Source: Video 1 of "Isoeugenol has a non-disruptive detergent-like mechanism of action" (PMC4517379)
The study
The authors test isoeugenol, an essential oil constituent of nutmeg, clove and cinnamon, on Escherichia coli and Listeria innocua, and on cell-free model membranes, to find out how it acts on bacteria.

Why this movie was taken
It is the direct view of membranes meeting isoeugenol. There are no cells; the objects are giant unilamellar vesicles (GUVs) of DOPG:DOPC (20:80), made in sucrose and settled in glucose solution. Green is Alexa Fluor 488 dextran, described as membrane-bound; red is Alexa Fluor 633 hydrazide, a water-soluble dye inside the vesicles. Isoeugenol (about 0.16 mg/mL final) was added outside the field of view, and imaging began about 5 min later, so it must diffuse in. Single panel, one confocal field, images every 4 s. The printed clock (apparently h:min:s) runs from 05:34:41 to 06:14:56, about 40 min; its zero is not explained. Scale bar 20 µm.

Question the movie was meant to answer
Do the shape, integrity, contents and motion of the vesicles change over time after isoeugenol is added, and if so how?

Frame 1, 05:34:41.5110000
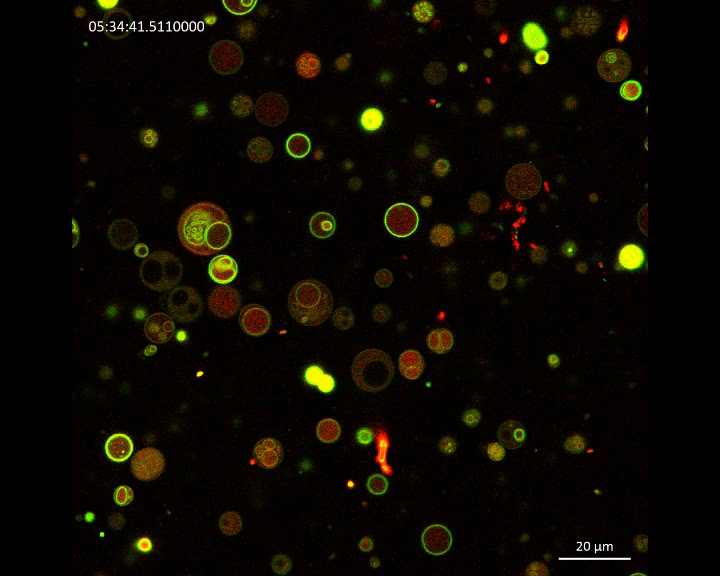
These giant vesicles are bilayers without cells: fluid, unsaturated DOPC with one-fifth anionic DOPG, giving a negative charge like that of bacterial membranes. No proteins, wall or metabolism can respond, so any change must come from lipid physics. A sealed bilayer holds back the charged, water-soluble hydrazide, while sucrose inside makes the vesicles sink through the glucose medium. Isoeugenol, a small hydrophobic phenol, should partition among the lipids as it diffuses in; the test is whether it then breaks, leaks, reshapes or merely loosens the membrane.

For now most vesicles look intact. They are round, up to about 15 µm across, with dextran outlining their rims and hydrazide filling many lumens against a dark medium, so the barrier is holding. Many enclose smaller vesicles, and one large vesicle surrounds a nearly dye-free compartment, which suggests that its inner membrane also blocks the dye; that compartment probably trapped outside medium when it formed. Rim and lumen brightness vary widely, probably from uneven loading, lamellarity and focal height. The very bright bodies are probably dense multilamellar lipid, and the irregular hydrazide-rich clumps probably aggregates. Because isoeugenol was added about 5 minutes earlier, this is an early state, not a strict untreated control, and one frame cannot show motion.

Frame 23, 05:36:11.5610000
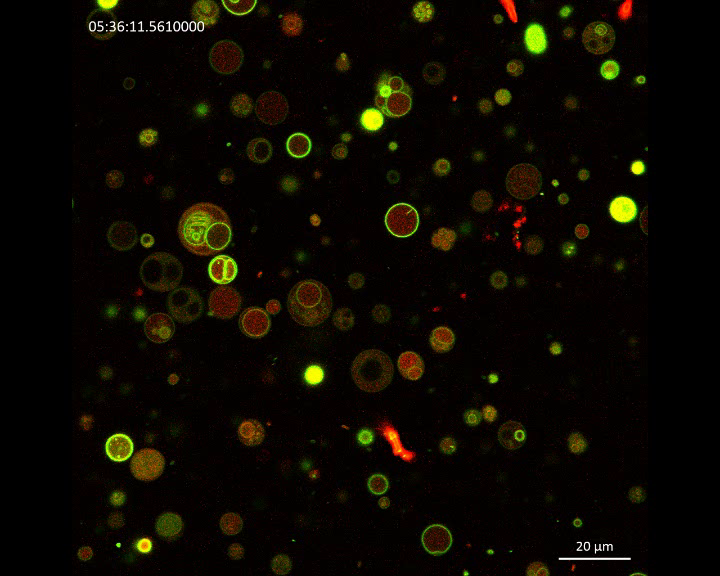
Most bilayers are still sealed. About 90 s on, the large settled vesicles keep their size, round outline and hydrazide-filled lumens, and the nearly dye-free compartment stays dark, so there is no sign of general leakage or lysis. Isoeugenol may already be entering the lipid, but no failed barrier shows it.

What changes is position and internal arrangement. The largest vesicles barely move, probably because they rest on or stick to the chamber floor, while smaller ones drift through or leave focus; a lost vesicle therefore need not have burst. A cluster of joined vesicles drifts in and stays beside a dense lipid body, suggesting weak adhesion, with no fusion visible. Enclosed vesicles shift inside their hosts, as expected in fluid lumens.

Inside one bright-rimmed vesicle, a thin dextran-marked strand repeatedly changes shape and position, probably a flexible membrane tubule moving through the focal plane. It could hold spare membrane area, but whether isoeugenol produced it or it was already there is unclear.

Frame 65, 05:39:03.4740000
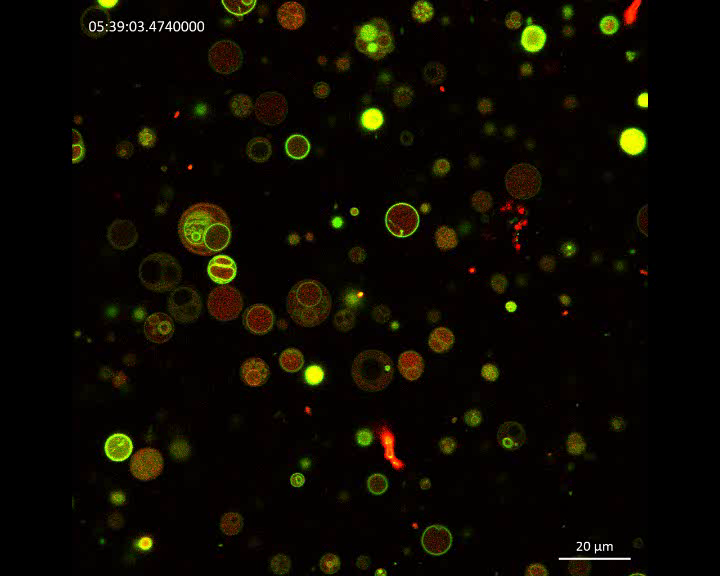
The bilayers still hold their barrier about four and a half minutes into the recording. The large settled vesicles keep their size and hydrazide-filled lumens, and the nearly dye-free compartment stays dark, although a small dextran-marked vesicle now sits at its edge. That vesicle either moved into focus or budded from the inner membrane; the frames do not show which. If isoeugenol has reached the lipid, it has not made these membranes detectably leaky.

The joined vesicles separate from the dense lipid body and drift away, still clustered. Any adhesion to that body was therefore brief or weak, and may only have been chance proximity; the contacts within the cluster are stronger.

Inside one small, bright-rimmed host, the paired compartments turn gradually until their partition lies almost crosswise to its earlier direction, showing that the assembly can rotate. The tubule in the other bright-rimmed vesicle vanishes and returns as a strand or spot, consistent with a mobile structure crossing the focal plane. Neither motion can yet be attributed to isoeugenol.

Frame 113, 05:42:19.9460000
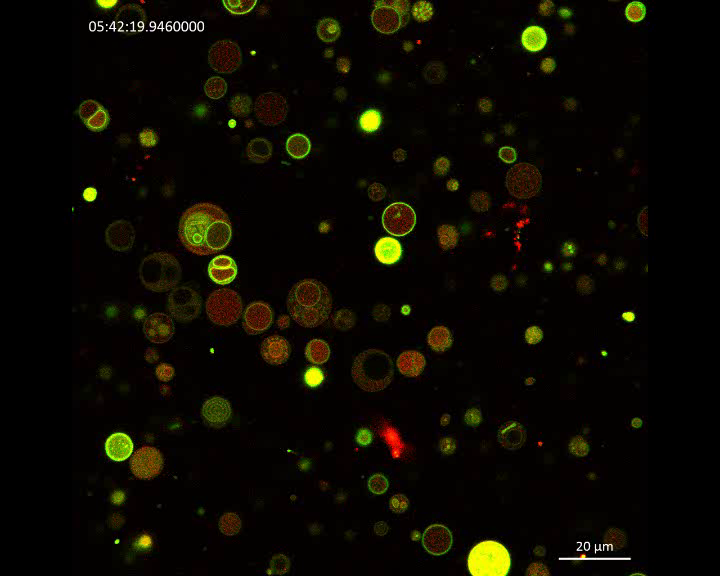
The bilayers stay sealed about seven and a half minutes into the recording: hydrazide remains in the large settled vesicles and the nearly dye-free compartment stays dark. The small vesicle at that compartment's edge travels around it through the host lumen and then leaves the focal plane, so it is mobile, which weakens my suggestion that it was an attached bud.

Membrane inside one dim host changes form. A small ring gives way to a curved and then nearly straight dextran-marked strand several micrometres long. An inner vesicle may have been drawn out or flattened, or a separate tubule may have turned into view. Isoeugenol could favour this by adding area to or softening the bilayer, but that is a guess.

Some mid-sized vesicles creep 7–8 µm, so they are not firmly stuck. Dense lipid bodies enter the field, one coming to rest against the tubule-bearing vesicle without visible fusion or rupture. A newly focused vesicle shows concentric membranes, confirming that some are multilamellar.

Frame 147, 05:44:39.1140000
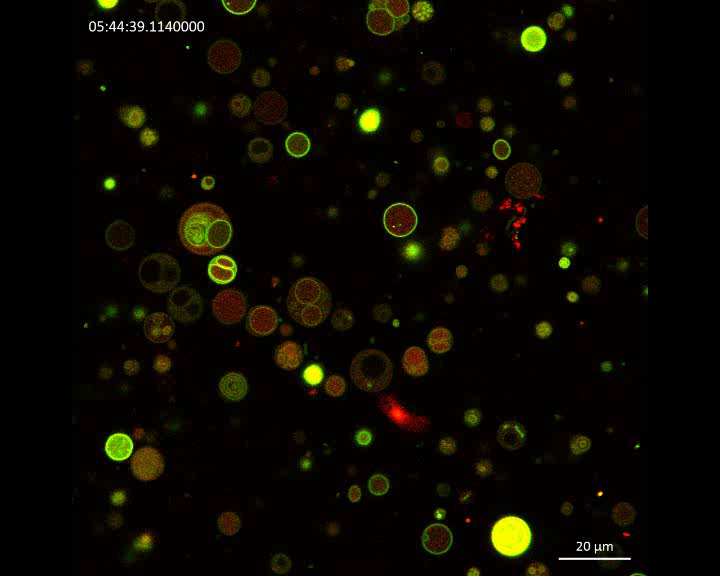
The bilayers still hold about ten minutes into the recording: hydrazide remains in the large vesicles and the nearly dye-free compartment stays dark. What changes is position. Several mid-sized vesicles, a large dense lipid body and the soft hydrazide-rich aggregate shift up to about 10 µm, mostly the same way, while the largest vesicles stay put. A shared direction suggests a weak current moving loosely settled objects, rather than membrane change; isoeugenol could weaken adhesion, but nothing yet shows that.

One vesicle slips off a dense body and passes around it within about 45 seconds, so that contact was weak. The dense body resting against the tubule-bearing vesicle gains a side lobe, probably a second body attaching, then leaves focus; its neighbour remains whole. A two-compartment vesicle shows a shrinking cross-section before disappearing, consistent with leaving the focal plane rather than bursting.

The strand in the dim host persists, now bent or doubled, so it is a lasting, flexible membrane structure.

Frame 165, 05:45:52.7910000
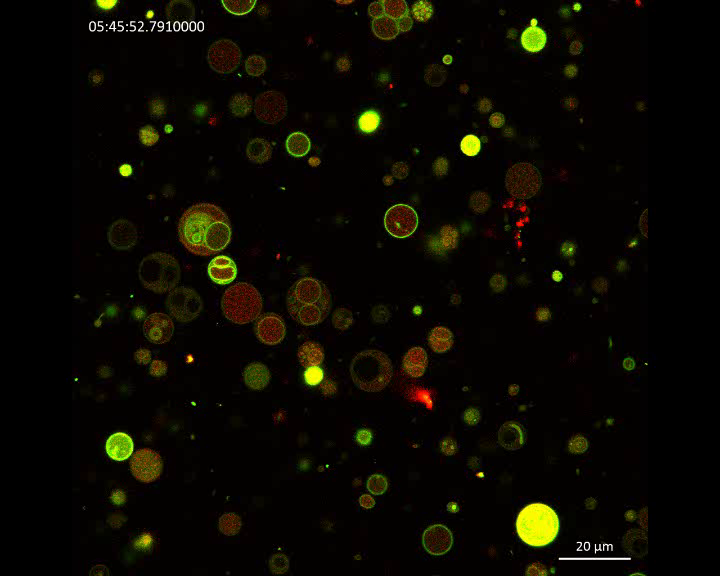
The bilayers still keep their contents about eleven minutes into the recording. The large vesicles remain hydrazide-filled and the nearly dye-free compartment stays dark, while the same slow current carries the largest dense lipid body about another 8 µm.

The hydrazide-rich aggregate briefly shows itself as a branched, tapering fibre about 25 µm long, then blurs and shortens. It is probably tilting through the focal plane; it is not a leak plume, since the vesicle beside it stays intact. My word "soft" was probably wrong: defocus had blurred its edges.

A drifting hydrazide-filled vesicle widens in section from roughly 9.5 to 11.5 µm, more likely a change in height than swelling. Another, beside a dense body, disappears, seems to return about 12 s later, then fades, so disappearance alone does not mean rupture.

In the dim host, the strand ends as a crescent along the wall, consistent with flexible membrane, perhaps a flattened vesicle. A small body now sits against another dense lipid body, either docked or budded. None of this yet points specifically to isoeugenol.

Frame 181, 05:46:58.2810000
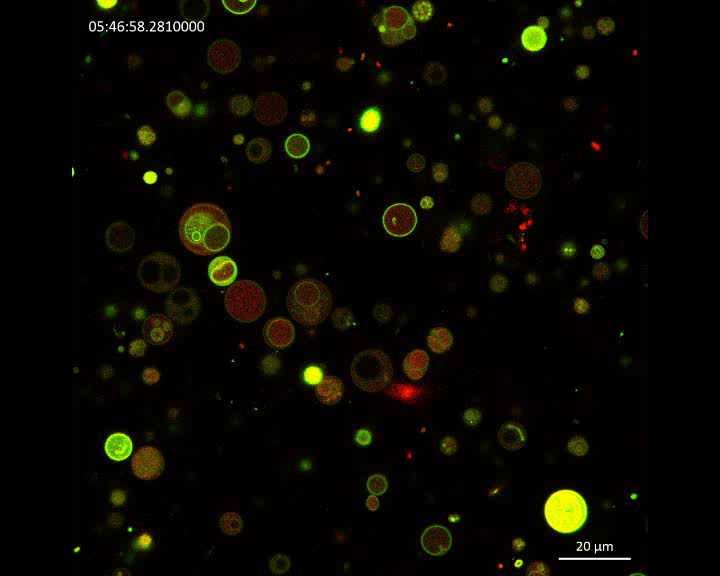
The bilayers remain sealed about twelve minutes into the recording. Hydrazide stays in the large vesicles and the nearly dye-free compartment stays dark, so any isoeugenol now in the lipid has not opened visible leaks.

The contacts and contents keep rearranging. A mid-sized vesicle slides around a dense lipid body from one side to the other, mostly within the last 30 seconds, and touches it without fusing. This second such slide suggests a weak, mobile contact. The joined cluster at the field's edge turns and changes its cross-section but holds together. One large host goes from two visible inner vesicles to one without losing dye, so the missing one probably left focus. A dense body shrinks in section and vanishes, consistent with rising or sinking.

In the dim host, the strand shortens, then reforms as an arc along the wall, behaving as lasting flexible membrane. The fibrous aggregate swings and blurs beside an intact vesicle, supporting tilting rather than leakage. Drift and fluid lumens could explain all of this without isoeugenol.

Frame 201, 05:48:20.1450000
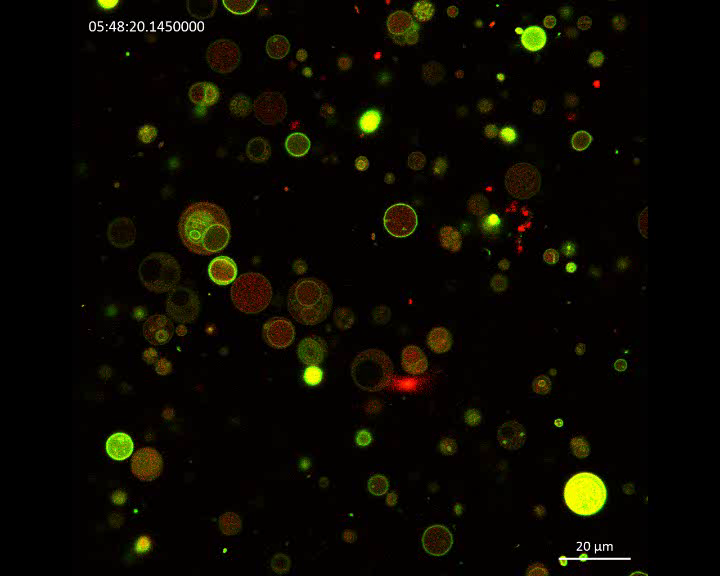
The bilayers still hold their contents almost fourteen minutes into the recording: the large vesicles keep their hydrazide and the nearly dye-free compartment stays dark. What moves is the membrane inside them.

In the dim host, the dextran-marked arc leaves one side of the wall, straightens briefly, then lies along a different stretch of wall before giving way to two separate spots. That sequence fits a bent tubule or sheet rotating until the focal plane cuts it twice, though it could also have broken up or beaded. A darker inner compartment is present in the host throughout, so the strand is probably confined between that compartment and the wall.

A small dextran-marked body also appears briefly in the lumen around the dye-free compartment, again showing mobile contents. The vesicle that slid around a dense body is gone within 12 s, while another drifts about 12 µm to that body without visible fusion. Such contacts remain weak, and the continuing current is explanation enough without isoeugenol.

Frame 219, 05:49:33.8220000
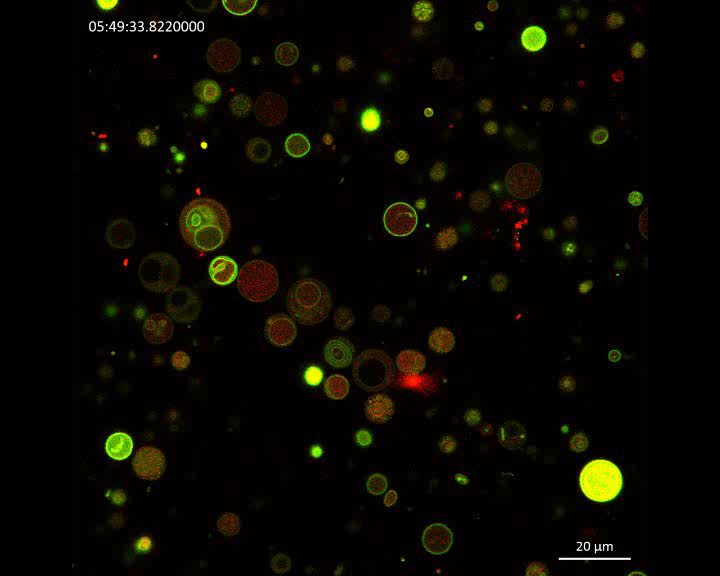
Some outer membrane now shows spare area, while the barriers still hold. A bright-rimmed vesicle flattens from a circle at 05:48:44 to an ellipse by 05:49:21, then becomes rounder within about 12 s, implying low tension. Isoeugenol inserting into the lipid could add such area, but flow or pre-existing slack could also explain it.

In the small bright-rimmed vesicle beside a large hydrazide-filled one, the section looks empty for a while, then within about 12 s shows a folded dextran-marked strand that ends as an S-shaped curve inside a round, unbroken rim. This vesicle has held two chambers and a partition since the start, so the simplest reading is that its known inner membrane turned back into focus. The curve may mean that this membrane is slack, but it need not be a new fold.

In the dim host, the two spots give way to wall-hugging crescents, return, and end as a straight strand opposite a spot. That supports a continuous structure moving around the inner compartment and weakens my breakup idea.

The multilamellar vesicle slides about 8 µm around its dense neighbour, and hydrazide-filled vesicles gather near the dye-free compartment's host, without visible fusion or leakage.

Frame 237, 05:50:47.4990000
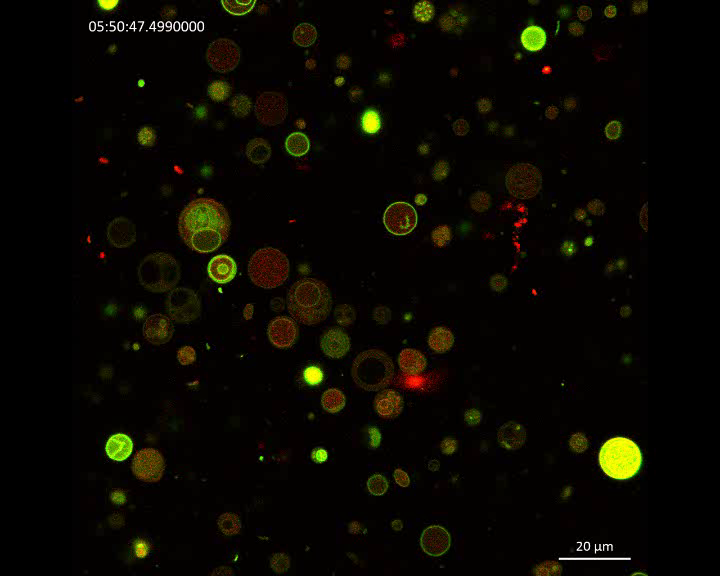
The clearest change is that slack membrane changes shape without the vesicles opening. In the small bright-rimmed vesicle, the S-shaped fold becomes a closed, elongated loop within about 12 s, then a small round ring by about 37 s, and stays so. This suggests a closed inner vesicle with spare area, folded and then relaxing, or turning through the focal plane, rather than lasting buckling. Another bright-rimmed vesicle becomes slightly pointed or teardrop-shaped, then rounds up, and a third alternates between lemon-like and oval. Such reversible shapes imply low tension. Isoeugenol adding area or softening the bilayer fits, but slack vesicles in flow could do the same.

The large vesicles keep their hydrazide and the dye-free compartment stays dark. The fibre reappears for at least 12 s at about 25 µm, then blurs again, supporting tilting rather than leakage. The dense body drifts about 8 µm, and the large hydrazide-filled vesicle moves about 5 µm away from its bright-rimmed neighbour, so that contact was weak.

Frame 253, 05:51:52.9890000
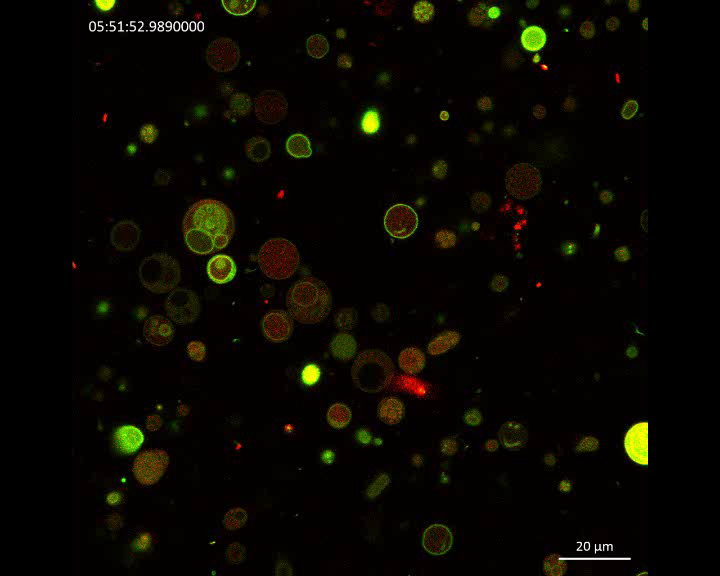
Slack membrane is now showing in several outer bilayers at once. A hydrazide-filled vesicle near the fibrous aggregate, about 7 µm across and at most mildly oval for the first 50 s, is stretched to roughly 9 by 5 µm within the last 12 s; it carries two inner compartments, which are drawn out with it. A bright-rimmed vesicle stays round until about 49 s, then carries a broad bulge with a slight neck that persists to the end. Others become oval or rod-like. A taut sphere cannot deform this way at constant volume, so these vesicles have excess area and low tension. Isoeugenol entering the lipid could supply it and soften the bilayer, which now looks more plausible; osmotic water loss, for instance through evaporation, could do the same.

The barriers still hold: the elongated vesicle keeps its hydrazide, and the dye-free compartment stays dark. The inner ring of the small bright-rimmed vesicle keeps its form but moves from the centre of its host to the wall within about 12 s and stays near it, so it can move, and may then lie against or be attached to the wall.

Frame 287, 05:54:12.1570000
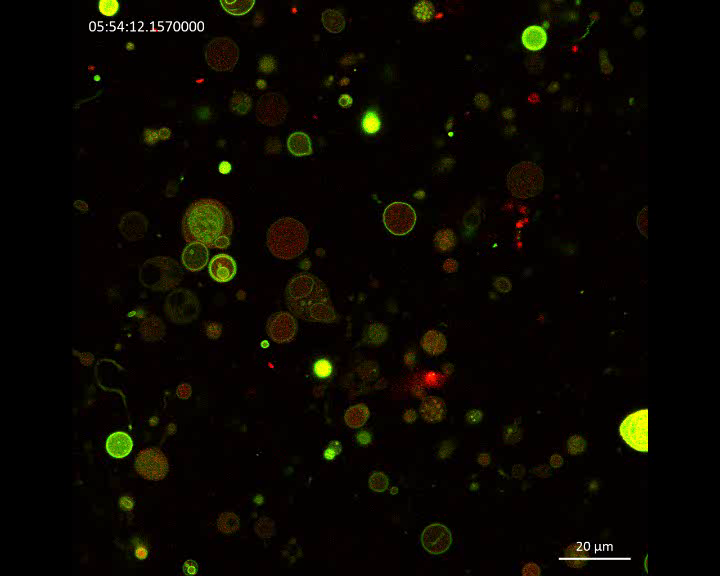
The first large vesicle loses its round form about 18.5 minutes into the recording, yet much of its dye stays enclosed. The host around the dye-free compartment is whole at 05:52:38, with a short dextran-marked strand at its rim. It has narrowed by 05:53:10, its outline is folded by 05:53:27, and by 05:53:43 it has spread into hydrazide-containing lobes and threads while the dark compartment loses its outline. The hydrazide signal inside the lobes is still about 70% of that in the earlier lumen, although the lobes are thinner. A burst bilayer should have emptied within seconds, so this looks more like excess area drawing a sealed membrane into a branched shape; partial loss of contents is possible. The fibre's tip lay beside the host and may have helped.

A neighbour behaves alike: a pit appears in a hydrazide-filled vesicle beside the host at 05:53:35, and within about 16 s it is a narrow stack of lobes. A host with two inner vesicles stretches into a teardrop without losing hydrazide. In the multi-compartment vesicle, a compartment once overlapping the edge now lies outside, either expelled or slid free.

Long, curved dextran-marked threads also appear, one over 20 µm, probably tubules storing excess membrane. Bilayer expansion or softening by isoeugenol fits; osmotic shrinkage remains possible.

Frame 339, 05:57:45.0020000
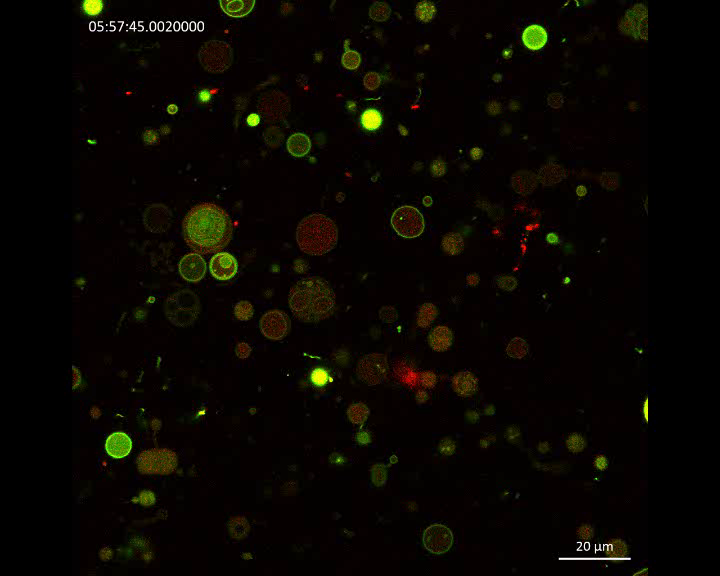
The bilayers now use their slack to turn spheres into cups, chains and tubes while keeping dye. A vesicle roughly 10 µm across, above the granular hydrazide-rich aggregate, is pitted at 05:54:40, is a cup curled around outside medium by 05:54:57, and by 05:55:13 is two lobes joined by a drawn-out bridge. By 05:56:35 three hydrazide-containing lobes lie there, and the nearest two keep a pointed contact to the end. That contact suggests a narrow neck, so this is a chain of lobes rather than proven division.

The ragged lobes left by the host of the dye-free compartment give way to a round, hydrazide-filled vesicle, about 8 µm across by 05:55:21, with the short bright strand still inside. Much of that membrane was therefore still sealed.

Several vesicles carry small outward buds, some on thin necks. One grows a lollipop-like stalk that is gone by the end, and another stays a capsule, about 11 by 7 µm, instead of rounding up.

A dim vesicle is drawn out into a flask-shaped loop, then appears as strings of beads by 05:55:58; whether it stayed closed is not visible. Short dextran-marked rods multiply. The largest hydrazide-filled vesicle remains round and full. Isoeugenol adding area or softening the bilayer would allow all this; osmotic shrinkage could too.

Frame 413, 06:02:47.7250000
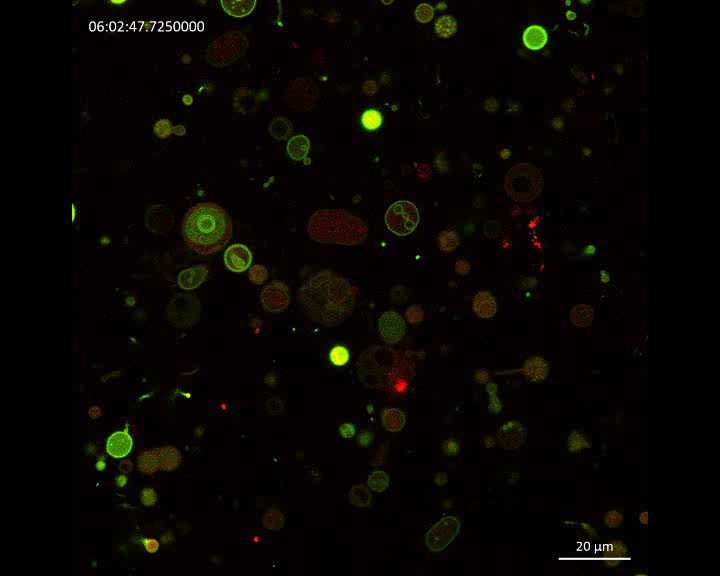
Lobed and stretched vesicles now pull back into spheres by folding inward, which shows that several had neither burst nor fully divided. The chain above the granular aggregate stretches into a long tube at 05:58:02, gathers into a blurred cup between 05:58:38 and 05:58:50, and by about 05:59:00 is a sphere of about 12 µm around a nearly dye-free pocket. Its lobes were therefore still joined, and the pocket is probably outside medium trapped by the fold.

The remains of the dye-free compartment's host do something similar. Arms extend again, one curls around a dark space from 05:59:35, and by 06:01:21 a round, dim vesicle of about 13 µm with an inner pocket lies there, most simply the same membrane reassembled.

A bright-rimmed vesicle elongates by 06:00:16, is round around an inner ring 49 s later, and ends with linked internal loops. The strand once inside it is not seen while it is elongated, as if inner and outer membrane exchange area.

The large hydrazide-filled vesicle stretches from about 11.5 µm across to roughly 16.5 by 9.5 µm while staying full; assuming symmetry, its volume has not obviously fallen, which favours area gain, plausibly from isoeugenol. The former capsule has a waist, and a narrow tubule joins another vesicle to a smaller neighbour.

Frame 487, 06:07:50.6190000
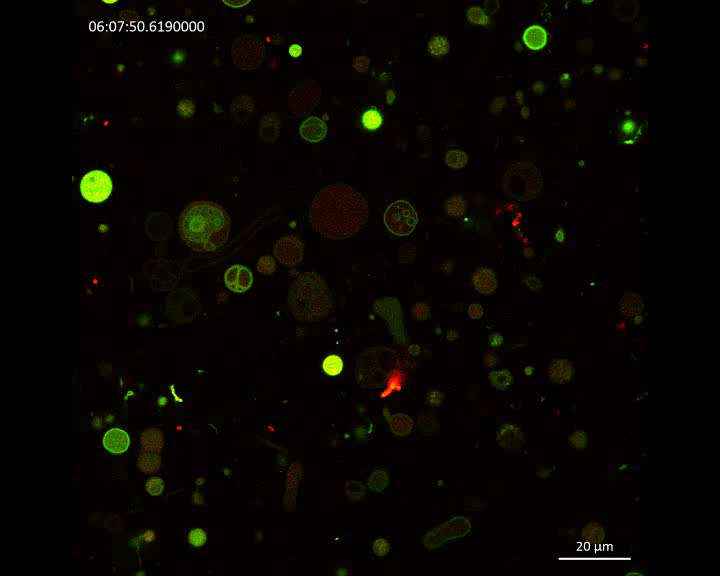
Excess bilayer keeps moving into new shapes and inner compartments while outer barriers hold. The large hydrazide-filled vesicle stays elongated until 06:04:30, about 19 by 9 µm. By 06:05:19 it is round with a small point on its rim, and it ends smooth, about 16.5 µm across. A sausage of that section would need roughly to double or triple its volume, so it was probably a flattened body that turned face-on; my earlier volume comparison, which assumed symmetry about the long axis, is therefore unreliable. Swelling is less likely.

The concentric membranes of the multilamellar vesicle lose their order between 06:06:08 and the end, giving several small compartments inside an unbroken rim. Its bright-rimmed neighbour's inner ring gives way to hydrazide-filled chambers with mobile partitions. Inward budding or rearranging inner bilayers fits both. Isoeugenol softening or expanding lipid is a plausible driver.

Outside, a faint double-walled tubule, about 30 µm long, extends from a foam-like membrane cluster, and a dim vesicle becomes club-shaped. The two-lobed pair rotates but stays joined.

